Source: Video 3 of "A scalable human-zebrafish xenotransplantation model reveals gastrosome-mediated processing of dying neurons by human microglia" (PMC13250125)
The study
The authors differentiate human induced pluripotent stem cells into microglia-like cells, inject them into the optic tectum of zebrafish embryos at 2 days post-fertilisation, and film how they behave in a living brain where many neurons are dying.

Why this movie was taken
It is part of the basic description of the transplanted cells' shape and behaviour. The human cells carry no disease mutation and come from the WTC-mEGFP-AAVS1-cl6 line, so they express green fluorescent protein throughout the cytoplasm; the host tissue is unlabelled. Single panel, live imaging on an Andor Dragonfly spinning-disc microscope. The printed clock runs from 0 to 119 min over 120 frames, about 1 min apart. A related figure panel shows a 5-day-old embryo, 3 days after injection, with a 10 µm scale bar; the bar in this file is unlabelled, so age and scale are probable, not certain. The host genotype is not stated for this movie.

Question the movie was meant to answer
What do the branches of transplanted human microglia-like cells do over time in the living zebrafish brain?

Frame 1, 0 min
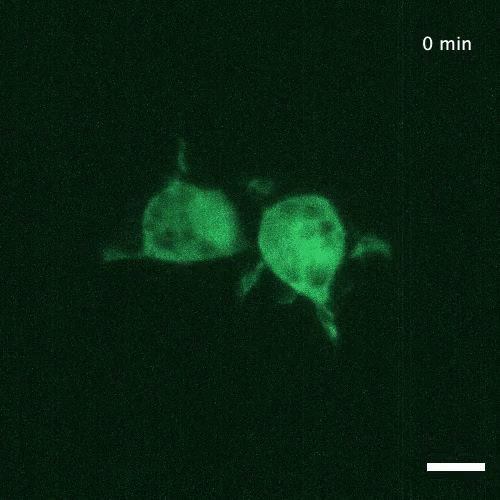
Two human microglia-like cells sit side by side in a living zebrafish brain, both compact and sparsely branched. Microglia are the brain's resident macrophages. In healthy zebrafish larvae their cell bodies stay nearly fixed while processes constantly extend and retract (PMC6855094): thin actin filopodia, plus thicker branches that also contain microtubules and can engulf dying neurons (PMC9674339). Cues include nucleotides and exposed phosphatidylserine. The developing tectum is rich in dying neurons, so it offers plenty of targets. The experiment asks whether human cells perform this surveillance in a fish host.

GFP fills the cytoplasm, so it reports cell shape rather than activity, and the neurons around the cells are invisible. Both cell bodies are large and rounded, about 15 µm across if the bar is 10 µm. One cell sends out a thin side process, and a second lies above it, joined only by faint signal; its neighbour tapers into a thicker trunk and has a short, leaf-like branch. The detached pieces nearby are probably branches passing through other focal planes. Round GFP-excluding spaces in both cells are probably vacuoles, perhaps phagosomes or lysosomes, though their contents are unseen. The brighter oval in the first cell is probably its nucleus, which free GFP can enter. A dark gap separates the cell bodies. Whether any branch is growing cannot yet be judged.

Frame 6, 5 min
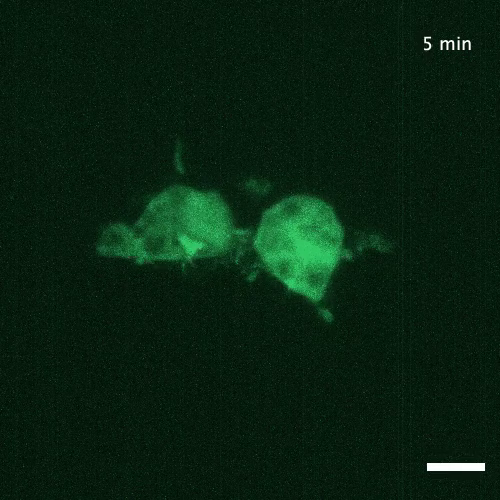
The two microglia-like cells remodel their edges within minutes while their bodies stay almost in place, so the few branches at the start understated how active they are. The right-hand cell throws out a spray of fine branches from its underside, reaching roughly 7 µm by 2 min if the bar is 10 µm, then largely withdraws them by 5 min as its trunk shortens. Such speed fits actin assembling at the tips and then being dismantled, although actin is not labelled.

The other cell replaces its thin side process with ruffled sheets, then a broad lobe with a dim centre. That could be a membrane cup around unseen material, a vacuole or simply folded lamella; uptake is not shown. Its upper process persists, so turnover is local. Fine protrusions also enter the gap between the cells, but contact is unresolved. A bright wedge appearing at 5 min is probably thickened or folded cytoplasm.

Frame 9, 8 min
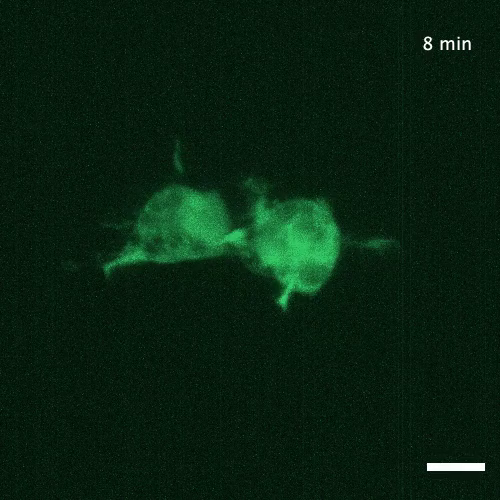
Both microglia-like cells now gather short-lived sheets and fine spikes into fewer, thicker processes. The left cell's dim-centred lobe breaks up by 6 min and a single tapered arm, about 7 µm long if the bar is 10 µm, replaces it by 8 min; this favours a ruffle over a completed phagocytic cup, though brief sampling of unseen material remains possible. Its bright wedge thins into a curved line by 7 min and then vanishes, as a moving membrane fold would.

The right cell withdraws its pointed trunk and rounds up there, while several fine spikes nearby give way to one flared stub, probably through local actin loss and regrowth. Its rounded lobes enter the gap at 7 min, and by 8 min the left cell's thickened tip meets its edge. They appear to touch, but overlap in depth could look the same. The left cell's upper process stays put, so some branches are far more stable than others.

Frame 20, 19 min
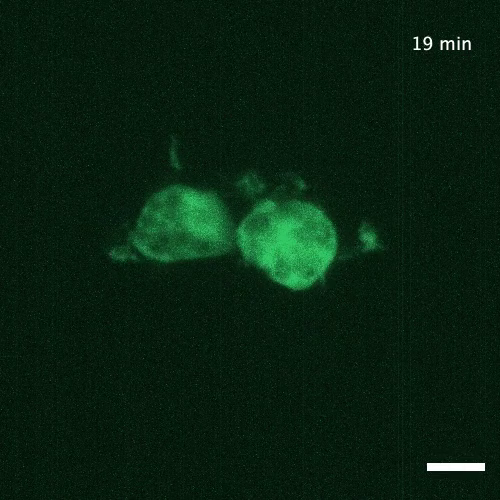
The two microglia-like cells withdraw most of the processes they had gathered by 8 min, and the right cell spreads its body toward its neighbour instead. The left cell's arm is gone by 10 min, and only faint, changing lobes probe that side afterwards. The right cell's stub is also lost, and the fine spikes and small spray that follow fade in turn, leaving a smoother underside by 19 min. Branches here probably test a spot briefly, then are dismantled unless something stabilises them.

The left cell's tip retreats from the gap by 10 min, while the right cell's pointed front broadens into a rounded, vacuole-containing edge about 3 µm farther forward. A narrow seam remains, so any contact has not visibly merged them. On its far side, the right cell forms a curled sheet at 17 min that becomes a compact bright knot by 19 min: a collapsing ruffle or possibly a closing cup, with no cargo visible. The left cell's upper process still persists.

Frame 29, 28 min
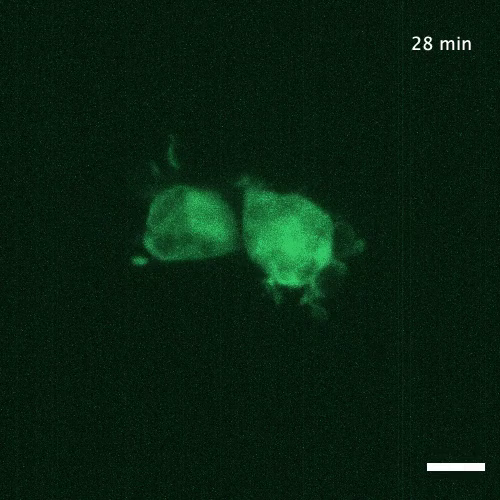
The right microglia-like cell resumes strong branching, rebuilding processes where it had withdrawn them, so retraction seems to be one phase of repeated sampling rather than a lasting retreat. Its underside stays nearly smooth until 24 min, extends one hooked process by 25 min, loses most of it by 26 min, then grows several short, branched spikes by 28 min. This speed again suggests local actin bursts.

On its far side, the knot elongates by 20 min into the end of a thin stalk, which weakens the closing-cup reading. Sheets and loops follow, then a process about 13 µm long at 25 min (if the bar is 10 µm), leaving a faint veil by 28 min. At its lower far corner a new crescent curves round a dark space by then; a cup on unseen material or a curled sheet would fit.

Beside its neighbour, a thin filament about 10 µm long runs from the patch above the gap across the left cell's top at 23-24 min, ending short of the upper process, and is withdrawn by 25 min. The shoulder then stands as a point joined to that patch and the seam clears, further evidence against fusion.

The left cell reshapes its side process into an arm, curved filament and lobe before leaving a small piece, probably still connected out of focus. The upper process persists.

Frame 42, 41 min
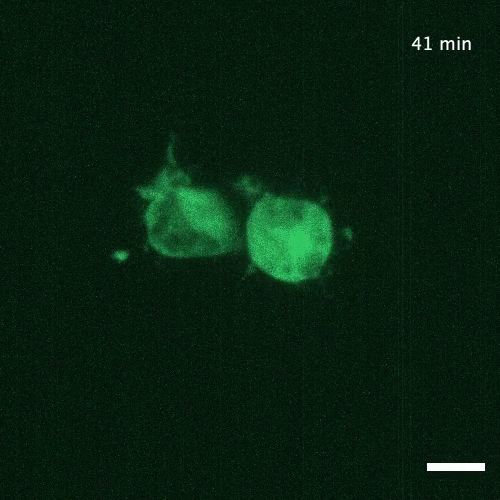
The right microglia-like cell moves its probing from its underside to its far side, then withdraws most of it and rounds up, a second cycle of extension and retraction. At its lower far corner a rimmed crescent surrounds a dark space about 5 µm wide at 29-30 min (if the bar is 10 µm), then loses its round outline and is a short stub by 33 min. It resembles a phagocytic cup, but it does not visibly close and no cargo is seen, so a folding ruffle is as likely.

The underside spikes are lost by 32 min as a thin process reaches about 9 µm from the far side; at 33-34 min a detached piece lies about 14 µm out, probably its tip linked out of focus. By 34 min spikes rise from both ends of a flattened far edge, and by 41 min only small pieces remain. A dark round space inside that edge is already visible at 29-31 min, while the faint veil still stands outside, so it is better read as an existing vacuole than as uptake of the veil's contents. The cell body also pulls back from its shoulder, leaving a faint patch beside the gap.

The left cell keeps replacing short side processes, then spreads a lobed sheet between 39 and 41 min that meets the foot of the upper process. The two look continuous, which suggests the branch is its own, although overlap in depth could look the same.

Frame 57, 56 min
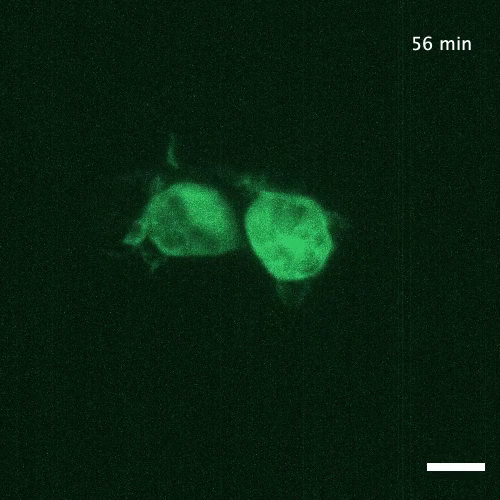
Both microglia-like cells keep sampling in short bursts, and several of their probes now open into thin loops or veils. The left cell loses the sheet at the base of its upper process by 44 min, leaving a thin arch to a bright-tipped filament that is gone by 48 min. That growth was brief, yet the upper process itself persists, probably anchored out of focus.

The left cell's probing then shifts to its outer side: a branched spray at 46 min breaks into small pieces, and a loop about 4 µm across (if the bar is 10 µm) stands there at 54 min. By 56 min it has narrowed to a wedge. A folding ruffle fits best; a failed phagocytic cup is possible, but no cargo is visible.

The right cell raises a rounded loop on its far side, clearest at 51 min and gone by 54 min. Its underside meanwhile extends a branched process about 7 µm, then replaces it with a faint veil, probably thin lamella. Its shoulder rejoins the patch beside the gap, so that patch probably belongs to this cell.

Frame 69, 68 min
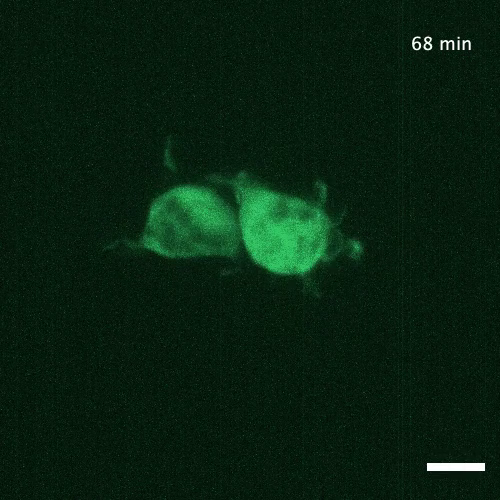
The right microglia-like cell concentrates its probing on its far side and lower corner, where thin membrane loops open and collapse within minutes. A rounded lobe at 60 min shrinks by 62 min. By 64 min, two rimmed loops stand there, the lower about 5 µm across if the bar is 10 µm. That loop breaks down to a short spike by 66 min, more like a folding ruffle than completed engulfment. The upper one leaves a faint rounded outline at 68 min, beside a bright knob and a new spike; a cup around unseen material remains possible. A fine underside process reaches roughly 8 µm before mostly withdrawing.

The cell's shoulder also thickens into the patch above the gap, strengthening the view that the patch is its own, and its body closes on its neighbour, leaving only a narrow seam. Contact is likely, fusion unsupported.

The left cell swaps its outer sheets for successive small lobes, then one tapered process; its upper process persists.

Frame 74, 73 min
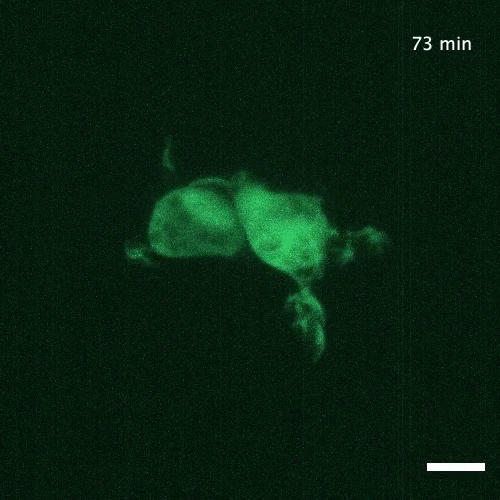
The right microglia-like cell commits much more membrane and cytoplasm to one direction, building the largest branched process so far on its underside. The faint veil there lengthens modestly until 70 min, then thickens and advances about 2-4 µm per minute, fastest in the last minute, to roughly 14 µm by 73 min (if the bar is 10 µm), with curled sheets and finger-like tips on a narrow neck. In zebrafish microglia, thick branches contain both actin and microtubules and extend at about 6 µm per minute (PMC9674339), so this could be such a branch rather than a bundle of filopodia. The cell body tapers into the neck, so cytoplasm is probably drawn in. A local cue could trigger this, but no target is visible.

The far-side loops collapse by 71 min, again without visible uptake, and a branched process extends there, so two sites are active at once. Dark vacuole-like spaces sharpen in the lower body, perhaps by moving into focus.

A thin arch now spans the gap from the right cell's shoulder to its neighbour's top; which cell owns it is unclear. At 71 min a faint strand runs from the foot of the upper process to the very spot where the arch meets the left cell, and is gone a minute later. It could belong to either cell, so it does not settle who owns that process.

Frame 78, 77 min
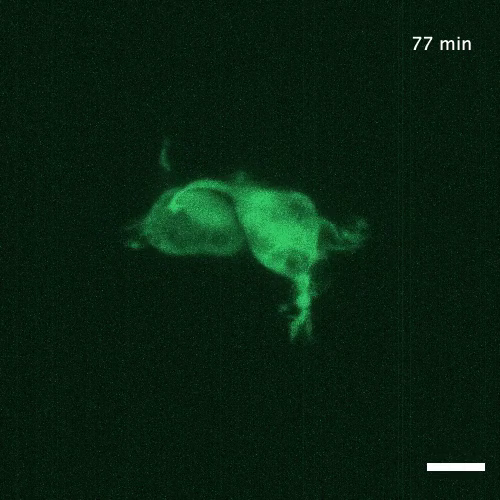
The right microglia-like cell reorganises its large underside process and pushes another over its neighbour. The underside process loses its long tip after 74 min and contracts by 75 min into a bright knob about 8 µm from the body (if the bar is 10 µm). By 77 min it is a stout trunk with a forked tip, about 11 µm long. Cytoplasm probably filled it as the outer sheets folded back, so it consolidated rather than collapsed.

The thin arch thickens from 74 min in continuity with the right cell's shoulder, then reaches further across the left cell by 77 min, ending in a bright blunt tip. It therefore probably belongs to the right cell. Close contact is likely, but a seam remains.

On the far side, a rim encloses a dark space about 4 µm wide at 75-76 min, then opens into looped strands by 77 min, favouring a ruffle over a sealed cup. Round vacuole-like spaces sharpen inside the body, their origin unseen. The left cell's side process almost disappears, then returns as faint spikes.

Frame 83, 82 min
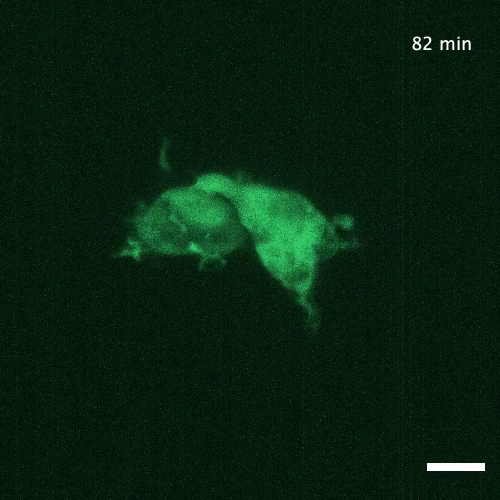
The right microglia-like cell takes back its large underside process while the arm above its neighbour thickens, and the left cell opens a new probing site. The underside trunk shrinks from about 11 µm to a stub by 79 min (if the bar is 10 µm), so its consolidation at 77 min was only a step toward withdrawal. Some of its cytoplasm may move to the arm, since one fades as the other brightens, but flow between them is not seen. A thin process regrows from the tapered lower body, reaching about 7 µm by 82 min.

The arm forks at 79 min, and one prong curves up to the foot of the upper process. The arm then thickens and lifts clear of the left cell by 80 min, confirming that it belongs to the right cell, before shortening to a rounded lobe by 82 min. The right cell thus appears to touch that process, as the left cell's sheet did at 41 min, so its owner remains open.

Faint rounded veils beside the right cell's lower body vanish by 82 min without visible uptake. The left cell rebuilds its side branches and, by 82 min, sends short forked spikes from its long-smooth underside; bright lines across its body are probably surface ruffles, suggesting a local actin burst.

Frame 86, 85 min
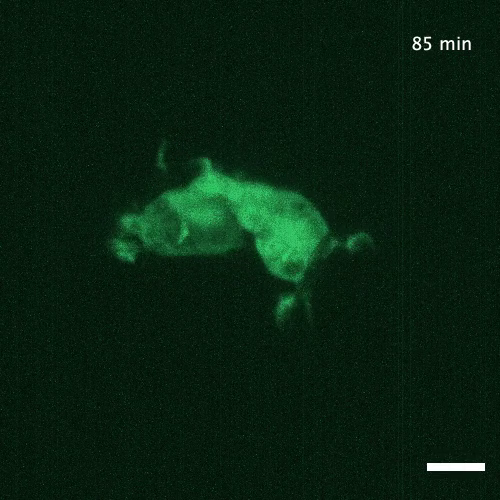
Both microglia-like cells turn fine spikes into broader sheets and lobes at several sites, another short sampling cycle. The left cell withdraws its underside forks within a minute, so that burst was brief. Spikes bristle from its outer side at 83 min, then merge into a lobe with a curved bright rim at 84 min and split into two rounded lobes by 85 min. A folding ruffle or an open cup would fit, but no cargo is visible.

The right cell's underside process forks at 83 min and widens into a two-pronged sheet before its base thins, leaving pieces probably joined out of focus. Its tapered lower body rounds up around a sharpened dark vacuole about 3-4 µm wide (if the bar is 10 µm); a phagosome is possible, but its formation was not seen. The far-side process becomes a curled tip on a narrow stalk.

The lobe above the left cell sprouts a hooked spike toward the persistent upper process by 85 min. A gap remains, so that branch's owner is still unresolved.

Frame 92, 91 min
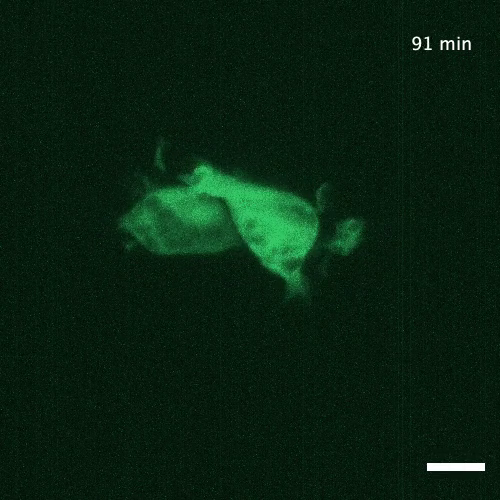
The two microglia-like cells pull in much of their outlying membrane, and the right cell stretches between its arm above the neighbour and its tapered lower end. The left cell's outer lobes spread into sheets and a longer side process by 87 min, then withdraw to a tapered tip by 89 min, which favours ruffling over an engulfing cup. The streak on its body is gone by 86 min and a smaller one flickers at 88 min, as surface folds would.

The right cell's underside process loses its bright tips and shortens from about 8 to 4 µm (if the bar is 10 µm), ending as a broad stub. On its far side, a thin rim encloses a dark space at 88 min but is gone by 89 min with no visible uptake; a curled tip and a new spike follow. The lower-body vacuole remains visible, with a small bright spot at its edge from 87 to 89 min, perhaps an overlying fold or dense cytoplasm; its contents remain unknown.

The arm loses its hook, sends small pieces toward the upper process at 90 min, then thickens by 91 min. A gap still leaves that process's owner unresolved.

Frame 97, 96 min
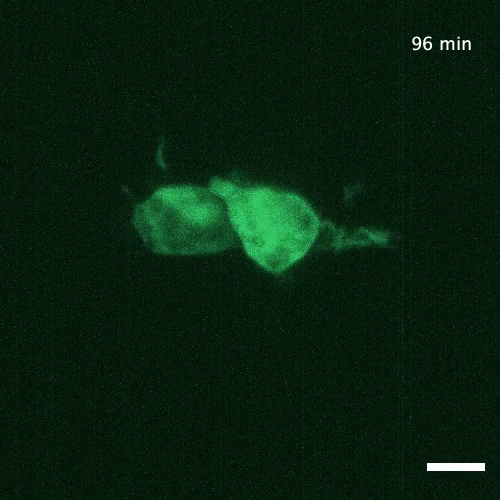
The right microglia-like cell gives up its stretched shape, pulling in both ends while it keeps probing from its far side. Its underside stub shrinks from 92 min and is almost gone by 96 min, and the arm over its neighbour shortens to a small knob, so cytoplasm probably flows back into the rounding body. The lower vacuole looks sharpest at 94-95 min and dimmer at 96 min; a shift in depth could explain this, and its contents remain unknown.

On the far side, a thin process reaches about 13 µm within a minute (if the bar is 10 µm), breaks into shorter branches by 94 min, folds into a small loop beside the body at 95 min, and extends again to about 12 µm by 96 min. Actin-driven regrowth at a favoured site fits, with no visible uptake.

The left cell withdraws its side tip and smooths that edge. The upper process stays put as the arm retreats, which argues against the arm owning it.

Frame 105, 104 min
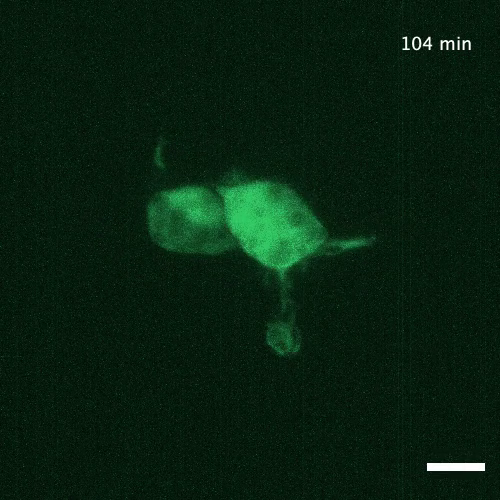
The right microglia-like cell launches a new long branch that ends in a rounded, rimmed structure, while its neighbour goes quiet. Two underside spikes appear by 97 min and stay short or fade until 101 min. One site then advances about 4 µm per minute to 13 µm by 103 min (if the bar is 10 µm), ending in an elongated loop. By 104 min the tip is a compact cup about 6 µm across on a thin stalk, about 15 µm from the body. Zebrafish microglia engulf dying neurons with cups at the tips of long branches (PMC9674339), so this is a stronger phagocytosis candidate than the earlier loops; with no cargo or closure visible, a folding ruffle remains possible.

The far-side process makes the cell's farthest reach so far, about 19 µm at 97 min and 21 µm at 98 min, with a bent tip. Its near part then shortens, but separate pieces lie out to about 27 µm at 101 min before they too are gone by 104 min, leaving one thin spike. The pieces lie roughly in line with the process, so they are probably its out-of-focus tip, although shed fragments cannot be excluded. The left cell has almost no branches from 97 min, rounds up and draws in its outer edge by about 2 µm, yet the upper process persists.

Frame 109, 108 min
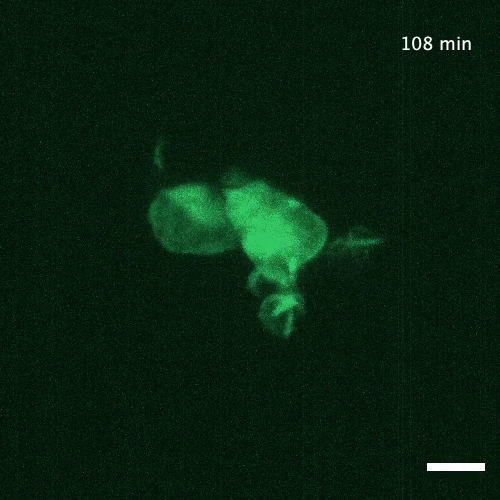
The right microglia-like cell takes its cup-like branch tip apart and rebuilds a similar one closer to the body, while its lower body swells toward that side. The tip opens into folded sheets along a widening stalk by 105 min, splays into branches by 106 min with a bright piece left at its end, and draws back to a flared crown by 107 min. By 108 min a thin rounded rim about 7 µm across (if the bar is 10 µm) surrounds bright internal folds on a short, thick neck, beside a new hooked loop.

The first cup therefore did not visibly seal, which weakens its case as completed engulfment. In the fish's own microglia about 40% of cups on dying neurons are aborted (PMC9674339), so repeated rounding at nearly the same site could mean failed and renewed attempts on an unseen target, or simply ruffling along a favoured branch. The lower body bulges and brightens toward the neck. Cytoplasm may flow there, but the cell's total signal in this plane also rises, so more of the cell may have moved into focus.

The far-side spike curls into a hook, then straightens beside a faint veil. The left cell and upper process barely change, so this activity is local to one cell.

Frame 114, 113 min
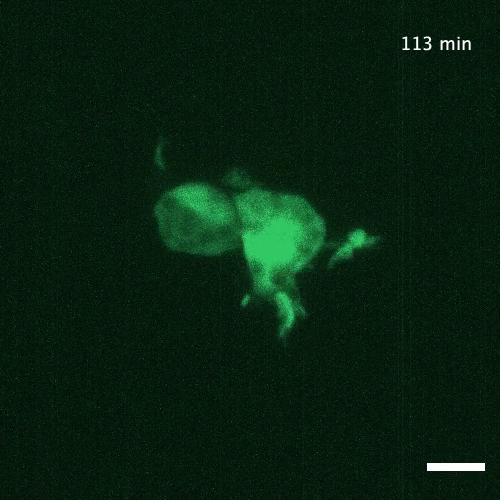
The right microglia-like cell keeps remaking its favoured underside branch, and again no cup visibly seals. The rounded tip opens into two folded sheets by 109 min, then closes into a rimmed loop about 6 µm across on a thin stalk at 110 min (if the bar is 10 µm). It collapses by 111 min into a tapered spike reaching roughly 14 µm. At 112 min a thickened, curved branch borders a faint round veil, which leaves only a small piece by 113 min. Such rapid opening favours actin-driven ruffling, although repeated attempts on an unseen target remain possible.

The far-side spike thickens by 111 min, gathers into two swellings at 112 min and then one bright knob with a short fork, so cytoplasm probably collects near its tip. The lower body brightens compactly while the upper body dims, consistent with cytoplasm shifting toward the active side or the nucleus entering focus. The seam stays clear. The left cell and upper process remain quiet.

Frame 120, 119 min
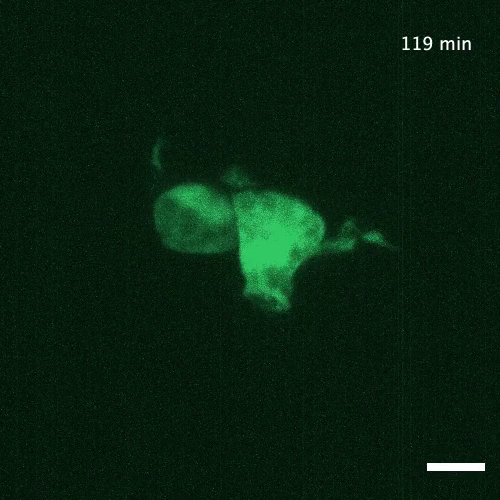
The right microglia-like cell ends the movie replacing its favoured underside branch with a broad foot, while its far-side process thickens and forks. The branch thins and extends to about 10 µm at 115-116 min (if the bar is 10 µm), tipped by a small loop and then a hook. It withdraws over the next two minutes as a veil spreads at its base, leaving a blunt, folded edge about 7 µm wide by 119 min.

A round dark vacuole about 4 µm across stands out inside the lower body, beside the branch's neck, and is still faintly visible at 119 min. A similar dark space already lay in the lower body at 108-112 min, so this is most simply the same vacuole shifting slightly and coming into focus; a new phagosome from the branch is not shown.

A stalk clearly joins the far-side pieces to the body from 116 min, confirming they belong to this cell, and the tip then splays and forks. The left cell stays quiet and the upper process persists. Over two hours, branches repeatedly extend, fold and retract around nearly stationary bodies, consistent with surveillance; engulfment remains unproven.

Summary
Human microglia-like cells in the zebrafish brain hold their cell bodies almost in place and repeatedly remodel their edges, a pattern consistent with surveillance for dying neurons and like that of the fish's own microglia (PMC6855094). Actin probably drives the fine extensions and microtubules may support thicker branches, although only cytoplasmic GFP is visible. Lengths assume a 10 µm bar.

Both cells start with few branches at 0 min. Within 5 min they extend and withdraw fine spikes and sheets, and by 19 min most have gone. Branching resumes by 28 min, mainly on the right cell, whose body shifts about 5 µm toward its neighbour over the movie, leaving a narrow seam. Thin loops open and collapse repeatedly, including a cup-like crescent at 28-31 min and several from 51 to 68 min. The right cell then builds a large underside branch, about 14 µm at 73 min, consolidates it by 77 min and withdraws it by 79 min, while an arm crosses over its neighbour. Both ends pull in by 96 min. Its far-side process reaches about 21 µm at 98 min, with pieces out to 27 µm. From 103 to 110 min, rounded tips form and reopen; by 119 min a broad foot replaces them. The left cell is quiet from about 97 min.

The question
The branches extend, fork, widen into sheets or loops, and retract within minutes, often regrowing from the same side of the cell. The movie answers this clearly for general branch dynamics: compare 0, 28, 77, 96 and 119 min, and the underside branch at 73-79 and 103-119 min. Cytoplasm probably enters some branches and returns on retraction, but focus changes also alter the signal.

What the branches accomplish is answered only partly. Surveillance fits, but the neurons are unlabelled and no uptake is shown. Two cells, one host and apparently thin optical planes also limit generality, and some detached pieces may be branches out of focus.

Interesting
A short process above the left cell persists for all 119 min and drifts sideways about 4 µm while other branches turn over. The left cell's sheet meets its foot at 41 min and the right cell's arm at 79 min. It could be an anchored branch of either, or part of a third cell. Persistence is certain, ownership is not; full z-stacks and two-colour mixed transplants would identify the owner.

The right cell makes several rounded tips on its underside at 103-110 min. In a companion movie with dying neurons labelled, a transplanted cell wraps a target, releases it and wraps it again, so repeated attempts are plausible here; macropinocytosis or plain ruffling also fit. The vacuole in its lower body late on was probably there beforehand, so it is not evidence of uptake. Recurrence is clear, but uptake is uncertain. Labelled dying neurons, a pH-sensitive cargo dye and an actin reporter would separate these.

The neighbours stay closely apposed without visibly merging, yet late on only one remains very active. Local cues, cell state or contact-dependent suppression could explain this. The asymmetry is clear, its cause a guess; many isolated and paired cells could be compared, with one partner laser-ablated or ATP released locally.

